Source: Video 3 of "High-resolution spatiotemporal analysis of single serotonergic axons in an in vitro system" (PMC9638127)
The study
The authors grow neurons from the midbrain (level of the rostral raphe nuclei) of 1-2-day-old C57BL/6 mouse pups and use several high-resolution imaging methods to study how single axons, serotonergic ones in particular, extend, contact other cells and branch.

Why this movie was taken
It is one of the live recordings meant to help interpret images of fixed, stained cultures. It shows a growth-cone region and nearby neurites in an untreated neuronal monolayer (no glial feeder layer) after 5 days in vitro. Imaging is label-free holotomography (520 nm laser, 60x objective, 37°C, 5% CO2): grey level reflects refractive index, not a fluorescent marker. The axons are unlabelled and may not be serotonergic. Single panel; frames appear to be z-projections of stacks of about 95 sections, recorded about every 7 s. Many file frames are repeats. No clock or scale bar is visible in the frames supplied; total duration is not stated.

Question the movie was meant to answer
How do a growth cone, its axon and the neighbouring neurites behave and interact over time?

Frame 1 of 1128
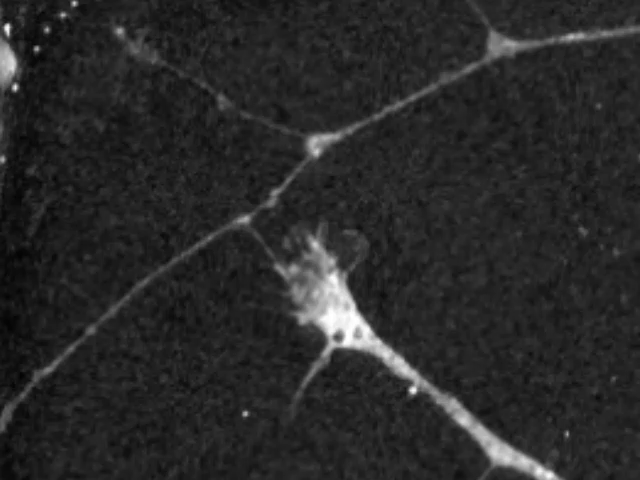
A growth cone, the motile tip of a growing neurite, is exploring the culture surface beside a thinner neurite. In growth cones generally, actin polymerises at the leading edge, pushing out filopodia and lamellipodial veils while myosin-driven retrograde flow draws actin back. Adhesions couple that flow to the substrate or to other cells, turning it into traction, and microtubules bring organelles into the central domain and consolidate the new shaft. Here refractive index reports mostly dry mass, so these proteins cannot be told apart.

The growth cone is spread and looks active: its dense, organelle-rich centre tapers into a thick axon, while its front frays into thin veils and spikes, one of them looped. Two round, low-index compartments at its base are probably fluid-filled vacuoles, perhaps from bulk membrane uptake, though gaps in the cytoplasm are possible. A side process leaves the same region.

A fine process already joins the growth cone's flank to the neighbouring neurite, which bends slightly toward it there, as if under tension. The neighbour's other branch points are also angled and thickened, suggesting a network balanced by pull. The movie will test whether this contact holds, strengthens or breaks, and whether either partner is remodelled; one frame cannot show who initiated it.

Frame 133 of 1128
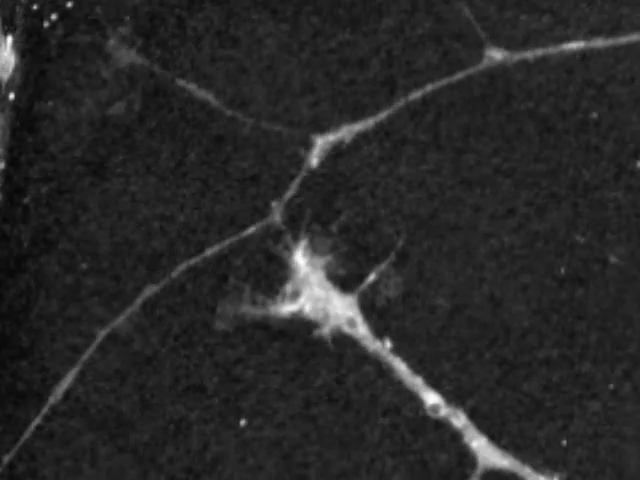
The growth cone is probing and pulling more than advancing: its body shifts forward by only about a third of its width while its protrusions turn over. The side process at its base disappears, others form on both flanks, and a veil spreads at the tip of one, as expected where actin assembly and retrograde flow nearly balance.

The first contact with the neighbour fails and is replaced. The fine process slides along that neurite to a small nub, thins, and by about frame 33 no longer bridges the gap. A veil then extends, and at about frame 57 one of its arms makes a new link, whose attachment again moves toward the nub. The cone sends a thick process up to it and withdraws, apparently leaving a thin strand. The neighbour is now sharply kinked at this point, which suggests pulling through an adhesive link, though its own tension could contribute.

One round compartment leaves the cone and travels down the axon toward the presumed cell body, while its partner stays. This favours a vacuole over a cytoplasmic gap, probably an endocytic one carried by dynein, the usual motor for cargo moving that way.

In the neighbour, a swelling creeps to the branch point, perhaps a cargo packet or an actin-based wave.

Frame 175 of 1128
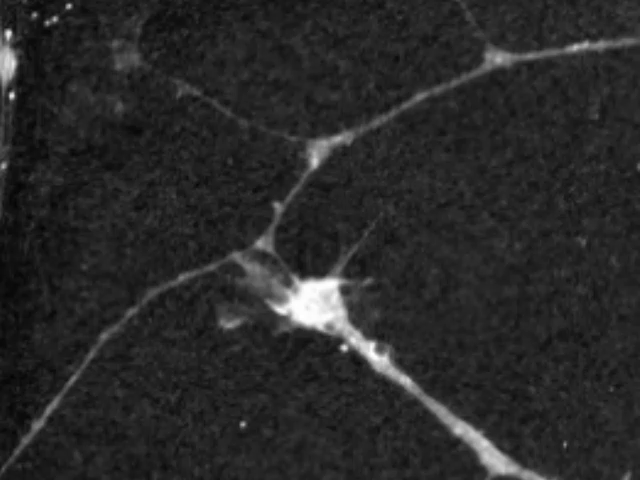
The growth cone now draws the neighbour toward it. Its forward spray of spikes collapses into a compact, dense body, which probably reflects thickening as myosin-driven retrograde flow pulls in the front. The strand left after the earlier withdrawal stays taut and straight, and the neighbour's kink is drawn steadily toward the cone while a small nub just beyond it stays in place. The cone's front pulls back but its body roughly holds its position on the substrate, so the traction probably comes from contraction of the front and the strand, not from the whole cone backing away. The neighbour's attachment point broadens into a triangular junction.

Retraction is not general collapse. A veil on the flank keeps reforming and finally spreads up to the neighbour beside the strand, apparently making a second contact, while a long, thin filopodium extends from the opposite flank.

The vacuole reverses, runs back toward the cone and then stalls near its base, bulging from the axon. Its transport is therefore bidirectional, so my earlier emphasis on dynein-driven export was too simple; opposing kinesin and dynein activity, or movement with the cytoplasm, could explain it.

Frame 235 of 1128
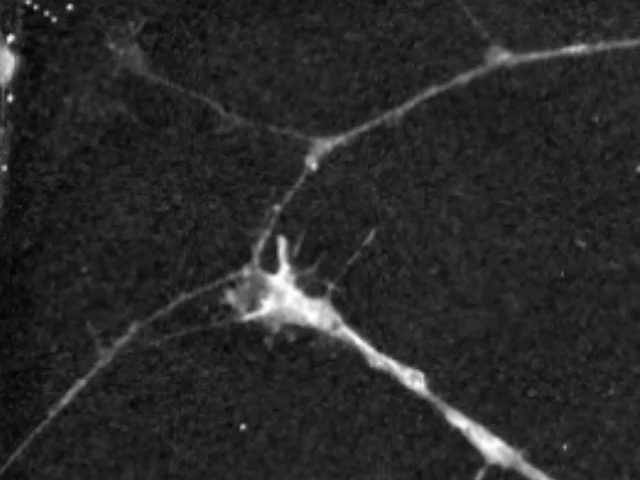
The growth cone turns a light contact into a broad attachment and moves up onto it. The veil touching the neighbour condenses into a dense process, then the cone's bulk shifts forward along it until its front sits almost against the kink, with a fresh veil and a stout spike beside the neighbour. In other growth cones, adhesion lets actin pull against its target while microtubules and organelles enter behind; that probably happens here, though neither is resolved. The neighbour's kink is drawn further toward the cone while the nub beyond it barely moves, so cone and target converge, fitting traction at the contact.

A flank protrusion lengthens, thins and reaches the neighbour at a second, distant site. There the neighbour bears a small spike, possibly a local response to touch. The opposite filopodium retracts and is replaced by others, so exploration continues.

The vacuole again moves away from the cone even as the cone advances, then mostly stalls, making passive drag by retracting cytoplasm less likely than motor transport.

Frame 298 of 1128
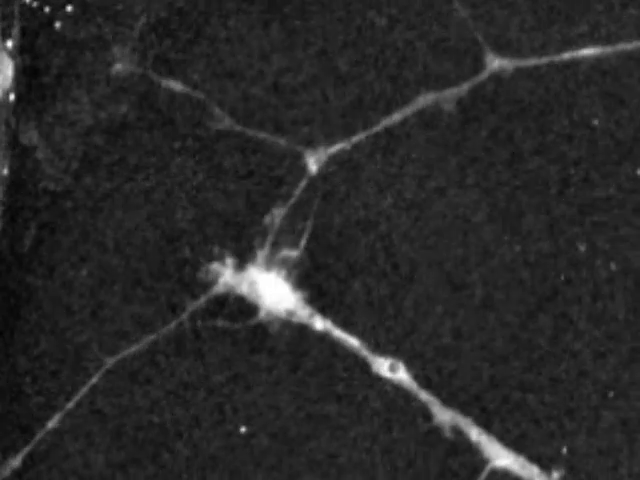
The growth cone climbs onto the neighbour and engulfs the kinked contact. A thin veil first bridges the remaining gap to the kink, then thickens as the dense cone body follows, until ruffles reach beyond the contact along the neighbour's far arm. That order, thin edge first and dense cytoplasm later, fits actin-led adhesion followed by entry of microtubules and organelles, though neither is resolved.

The pull acts mainly on the near part of the network: the neighbour's far arm straightens toward the cone, while both upstream branch points hold their places on the substrate and so seem firmly anchored. The second, distant contact is fickle. Its thin process shortens, reaches the same bend again and shortens once more, leaving the neighbour still bent there, probably held by substrate adhesion.

Protrusion is not confined to the cone. The axon shaft puts out a side spike that shrinks, and the neighbour forms a short-lived veil between its branch points, suggesting local actin assembly along shafts. The axonal vacuole mostly stalls, then drifts slightly coneward, so motor transport and movement with the shaft remain possible.

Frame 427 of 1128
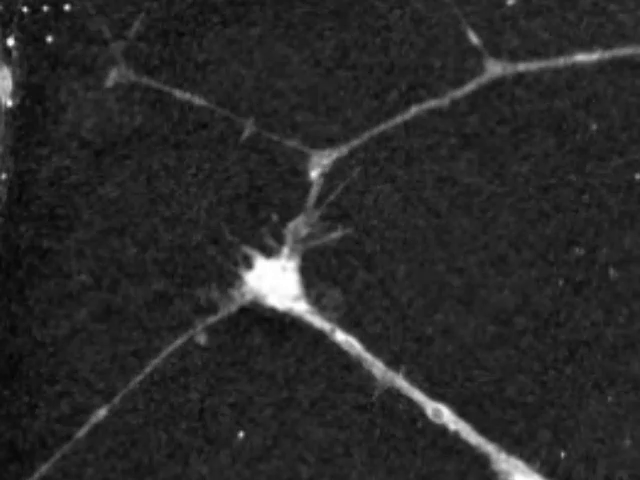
The growth cone now works on the contact rather than moving past it, repeatedly crawling up the neighbour's near arm and pulling back while its body makes almost no net advance. A veil climbs toward the branch point, condenses, gives rise to two stout spikes, then spreads and climbs again before the body ends compact and dense. These cycles probably reflect alternating actin assembly and myosin-driven contraction. Early ruffles along the far arm withdraw, leaving most late filopodia on the branch-point side, so the cone has engaged the neighbour without settling on a direction.

The neighbour yields further. Its far arm slides sideways and the bend I attributed to substrate adhesion smooths out, suggesting that hold was weak and gave way under tension. Its branch point also broadens, perhaps through local actin assembly or partial zippering of the arms.

The axonal vacuole moves away from the cone in steps, with pauses and small reversals. It outpaces the shaft's own shift, favouring motor transport.

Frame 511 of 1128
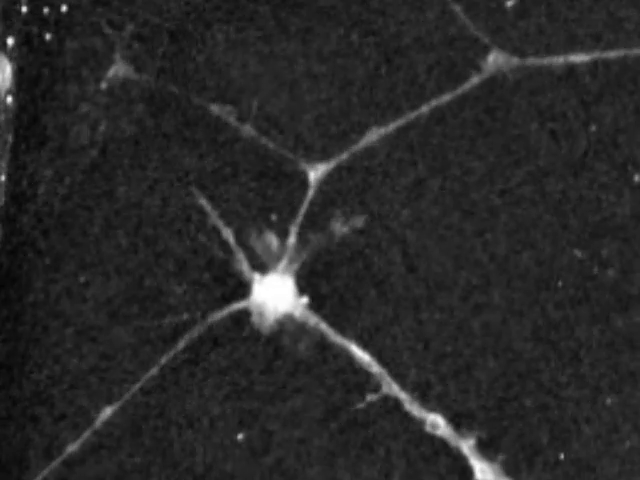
The growth cone shifts its exploration away from the neighbour, then contracts into a ball while keeping its attachment. The veil on the near arm withdraws, leaving that arm thin and straight, while spikes and veils fan out from the opposite flank into free space. Stout protrusions briefly return along the near arm, but the body then rounds up, leaving one long flank process and a few faint remnants. Actomyosin contraction with weakened substrate adhesion would explain this; the straight arm suggests tension persists. The axon bends as its more distant, thicker part slides sideways, and the far arm bows, so the pull is being redistributed.

The neighbour's branch point narrows again, favouring temporary actin-rich swelling over the zippering I suggested.

The shaft spike lengthens into a long filopodium, then partly retracts, confirming protrusive activity away from the tip. The vacuole moves back and forth with little net transport, so its earlier stepwise departure was not sustained.

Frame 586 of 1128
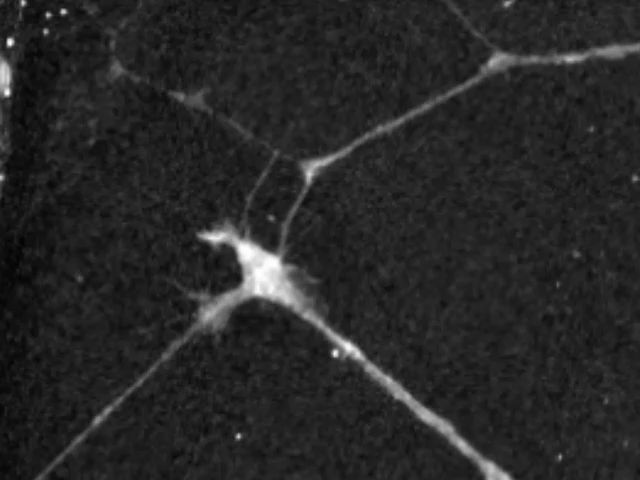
The growth cone recovers from its rounding and builds a second bridge to the neighbour, so the contraction was temporary. A veil from the flank process reaches the neighbour's thin limb beyond the branch point, then narrows into a fine strand whose attachment slides toward that branch point. This repeats the earlier veil-to-strand sequence and probably reflects actin-led adhesion followed by withdrawal of cytoplasm, leaving a tether on a mobile adhesion. The original near arm also thins but holds.

The dense ball then loosens into an elongated body, inching toward the neighbour. Ruffles and filopodia build up along the far arm until a small fan sits some way out, while a stout process pushes into free space. Renewed adhesion and actin assembly would explain this respreading; direction remains unsettled.

The axon straightens and loses its side spike, consistent with tension. Its vacuole drifts away from the cone and is no longer clear by the end. On the neighbour's thin limb, a swelling moves away from the branch point, either as cargo or an actin-rich wave.

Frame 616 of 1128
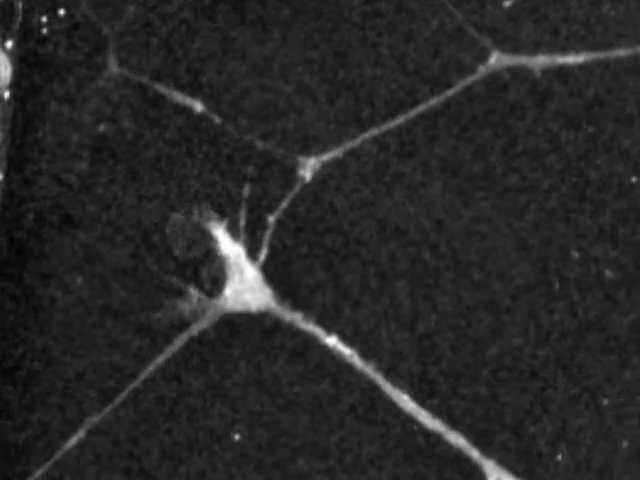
The growth cone loses its second bridge while holding the first, and its body is drawn sideways, away from the original near arm. The bridge's foot first slides back out along the neighbour's thin limb, reversing the drift in my last note, and the limb becomes angular there. The strand then lets go: the limb straightens and the freed strand shortens toward the cone. That recoil suggests the strand was under tension and its adhesion failed, probably under rising load as the body shifted.

The near arm survives but swings with the cone and bends around a small particle that was beside it and has hardly moved, so the particle probably acts as a fixed pivot.

Protrusion becomes polarised. Ruffles on the axon-side flank withdraw, a front process swings round and thickens, and faint, broad veils spread from it and from the far-arm side into the space between. New adhesion there could supply the sideways pull, though tension in the far arm could contribute. The thin limb's swelling spreads and condenses with little net travel, favouring an actin-rich swelling over directed cargo.

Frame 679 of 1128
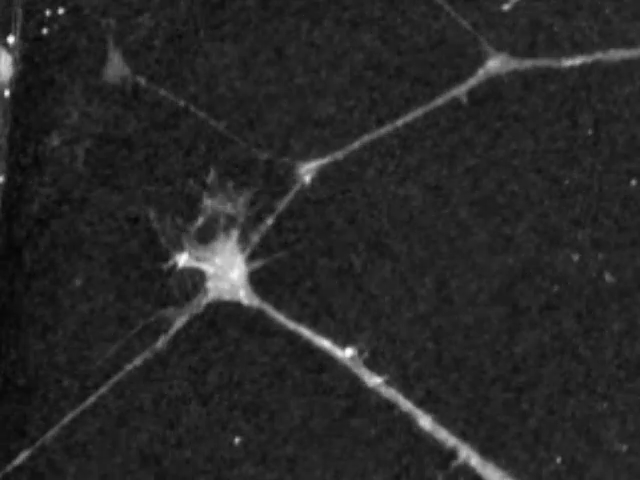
The growth cone rebuilds its leading edge from the front process, contracts it and then spreads again, keeping its grip on the neighbour. Filopodia first fan out; a ruffling veil partly climbs the near arm as dense cytoplasm gathers behind it, then withdraws as the front compacts. By the end the body has loosened beneath a broad, delicate fan aimed mostly into free space. This again suggests alternating actin assembly and myosin contraction, but the body also gains ground, by roughly a third of its width. As it shifts away from the axon, the near arm's bend disappears and the arm runs straight to it, suggesting tension now pulls in line.

On the neighbour's thin limb, the swelling travels steadily away from the branch point and opens into a triangular veil at the limb's far corner. "Little net travel" was premature: this resembles the actin waves known from other neurons, though cargo delivery remains possible.

A small, bright bead already present beside the axon crosses from one side of the shaft to the other. It is probably a particle or vesicle held at the surface and not a bud of the axon. A dense patch creeps along the shaft away from the cone, and a fine filopodium runs beside the far arm.

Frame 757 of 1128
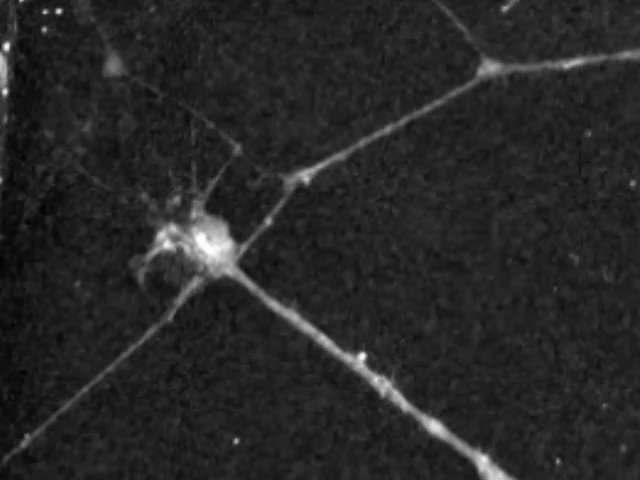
The growth cone advances along the line of its axon and captures the neighbour's thin limb at its flank, making a new lateral bridge. Its dense front process first thickens and swings toward the limb, then disperses as delicate veils spread out from it, as expected if actin-led protrusion precedes adhesion. A strand from the veils then catches the limb and kinks it sharply, drawing it toward the cone.

Between the kink and the branch point, the limb fades until only a stub at the branch point is clear. It may have detached there, or be too thin to resolve. Detachment would mean the cone's pull is rewiring the network and not just bending it.

Meanwhile the body moves forward by about half its width and rounds up, leaving a longer, slim shaft behind it, by consolidation, stretching or both. The near arm holds. The distant branch point does not move toward the cone and the near one does so only marginally as its shape changes, so most of the pull is taken up by the thin limb and little reaches the anchored parts of the network. Brief protrusions beside the far arm and on the opposite flank withdraw, while hooked ruffles still probe free space.

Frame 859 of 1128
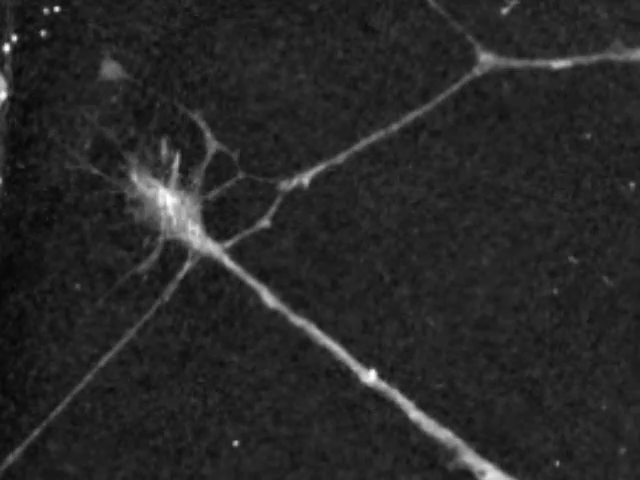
The growth cone advances away from its axon, stretching from a rounded body into a streamlined one aligned with the shaft. Dense cytoplasm loosens into a broad fan of veils and spikes, which then narrows as the body moves forward. This probably reflects actin-led spreading, followed by flow of organelles and microtubules into the new front. The old near and far arms now join at the cone's neck, so the cone is moving past this contact without releasing it. The near arm again bends at the small particle, supporting its role as a pivot.

The lateral bridge is rebuilt. Its kink slides along the thin limb toward the branch point and the strand appears to let go; then a new process catches the limb farther out, and two strands end up forming a small mesh. The limb's link to the branch point reappears early, so the detachment I suggested was probably faintness.

The axon straightens, the bright bead settles against the shaft, and brief side filopodia come and go, fitting tension plus local protrusion.

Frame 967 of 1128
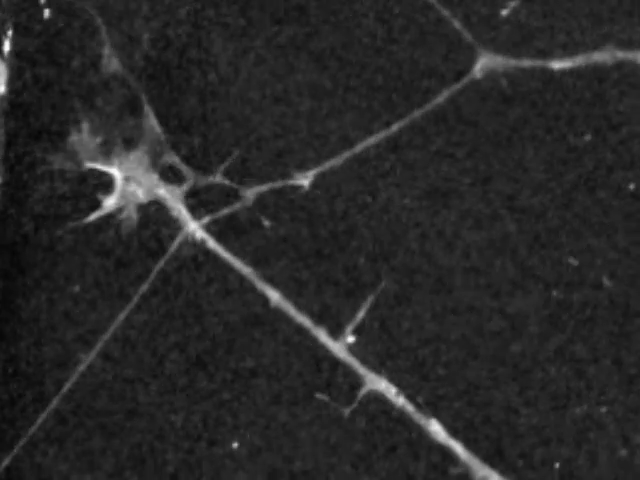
The growth cone turns its rear into new axon while its front moves on. Dense cytoplasm spreads into a spiky fan, piles into a tall ridge, probably a folded ruffle, then shifts into a second forward lobe. By the end the former cone base has narrowed into a slim neck behind a front with a dense, curved rim. This fits actin-led protrusion followed by microtubule bundling and membrane contraction, though neither is resolved.

The neighbour is remodelled further. Its near arm slips off the particle, which stays behind, and straightens, so that pivot was a releasable snag. The branch point then moves toward the cone. The mesh fades; a branched flank process replaces it and joins the branch point, and the thin limb finally runs straight to the cone's flank beside a small loop. The far arm bows before tightening again.

The axon is active too. A swelling runs along the shaft to the cone's neck (about frames 905-949) and fades there, either a cargo packet or an actin wave, which in other neurons travel toward neurite tips (PMC4805541). Beside the bright bead, the axon extends a filopodium on one side and a veil on the other that gives way to a forked process. These resemble early branch initiation in other neurons, but may not persist.

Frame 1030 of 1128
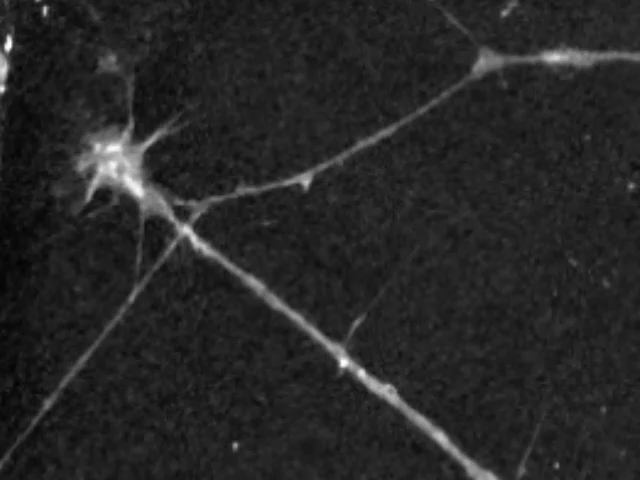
The growth cone and its neighbour are now zippering together. The flank process and the near arm, both meeting at the branch point, merge progressively until that junction lies almost against the cone's neck, leaving a small triangle. The nub upstream barely moves, so the neurite between nub and junction lengthens, rather than the whole neighbour being hauled in. Adhesion between the strands probably drives this against tension, as shown for cultured olfactory axons (PMC5478281).

The cone consolidates more than it advances: its front edge draws back slightly as the dense rim folds in, while body mass moves up behind it, refilling the neck and then gathering into a compact body with radiating filopodia. Last note's narrowing was thus partly reversible. One filopodium grows from the opposite flank and catches the far arm, while the thin limb's attachment shifts to the cone's front.

On the axon, the forked process retracts, while its opposite partner thins and dims toward the tip but persists, so at most one of the two remains a candidate branch. A new filopodium sprouts farther back, and a swelling creeps along the neighbour toward its distant branch point.

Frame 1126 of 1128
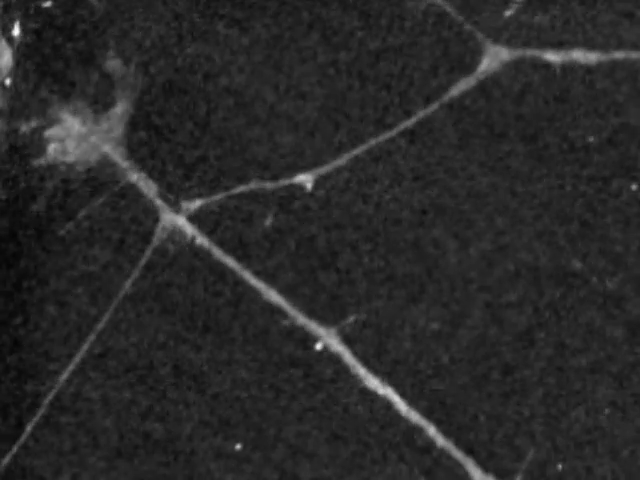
The growth cone resumes its advance and leaves a longer, slimmer shaft beyond the contact, so the compaction in my last note was a pause for its front. Its compact body throws out two dense arms. One grows along the captured thin limb, thickening over it until it reaches the limb's far corner, so the neighbour again serves as a track; the other enters free space. Both open into spiky lobes and then disperse into broad, faint veils. This probably reflects actin-led splitting and respreading, with the rear then bundled into axon, though neither is resolved.

The filopodium that caught the far arm slides toward the axon, thickens into a triangular web, pulls the arm into a kink and then closes against the shaft, leaving the arm straight. The small triangle at the branch point closes too. Both fit zippering driven by adhesion against tension, and the neighbour stays joined behind the advancing cone.

The axon's side filopodium lengthens again, then shortens to a stub while its base slides a little coneward. Shaft thickenings on either side stay in place, so local sliding is likelier than the whole shaft being towed. The bright bead swings to the other side and also drifts coneward. The neighbour's swelling reaches its distant branch point, which broadens, fitting an actin wave or cargo delivery.

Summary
A growth cone advances by coupling actin protrusion and actomyosin pulling to adhesions, then consolidates its rear into axon; these molecules are inferred here, not seen. Times are file frames. Each distinct image repeats about four times, so one scan per 7 s would make the film roughly 30 minutes long, but no clock confirms this.

At frame 1 a fine process links the cone to a neighbouring neurite; it fails by about frame 33 and a new link forms at about 57. The cone draws that neurite into a kink (133–175), then moves onto the contact and engulfs it (235–298). It climbs and retreats with almost no net advance (to 427), rounds up without releasing the neighbour (by 511), and respreads with a second bridge (by 586) that fails and recoils (by 616). After a further cycle of contraction and spreading (679), it moves forward and catches the neighbour's thin limb (757). It then streamlines past the kinked contact (859) and turns its rear into slim shaft (967). Strands zipper together (1030), and by 1126 the cone has spread along the thin limb and into free space, with the neighbour still joined to the axon behind it. Relative to the substrate, its body travels more than four body widths, most of it after 511.

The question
The movie answers the question partly. It shows clearly that the cone alternates spreading and compaction, loses and remakes a contact, then keeps that remade contact, reshapes its neighbour and eventually moves on without visibly releasing it (frames 57, 298, 859, 1126). Other contacts are temporary: the second bridge lets go between 586 and 616. The axon changes too, forming side filopodia, straightening and lengthening behind the cone; no side process becomes a stable branch. The neighbour yields and bends near the cone and makes its own brief veils and moving swellings, but its branch points are hardly displaced toward the cone until zippering begins late.

The movie cannot show whether the axon is serotonergic, whether the contact is synaptic or only adhesive, or how forces divide between the partners. One untreated example cannot establish typical behaviour.

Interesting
First, the cone's side contacts become a lasting junction on its axon, as strands merge and a small triangle closes (967–1126). Zippering, in which adhesion wins over tension in other cultured axons (PMC5478281), could convert exploratory touch into network wiring. I am fairly confident of the geometry, less of the mechanism. Adhesion-blocking antibodies, low-dose blebbistatin and laser cutting of single strands would separate adhesion from tension.

Second, the cone advances far while older parts of the axon stay put. Late on, a side filopodium's base slides a little coneward, but shaft thickenings around it do not, so growth probably comes mainly from adding shaft behind the cone and not from towing the whole axon. Confidence is moderate, since thickenings may not be fixed to the cytoskeleton. Tracking docked mitochondria or photomarked microtubules together with traction-force microscopy would test this.

Third, swellings travel along both neurites. In the neighbour, one opens into a veil (679) and another reaches a branch point that then broadens (1126); in the axon, one runs to the cone's neck (about 905–949). They could be actin waves or cargo packets that prime protrusion. Confidence is low to moderate. Simultaneous live actin and vesicle reporters, with acute actin or kinesin inhibition, would distinguish them.

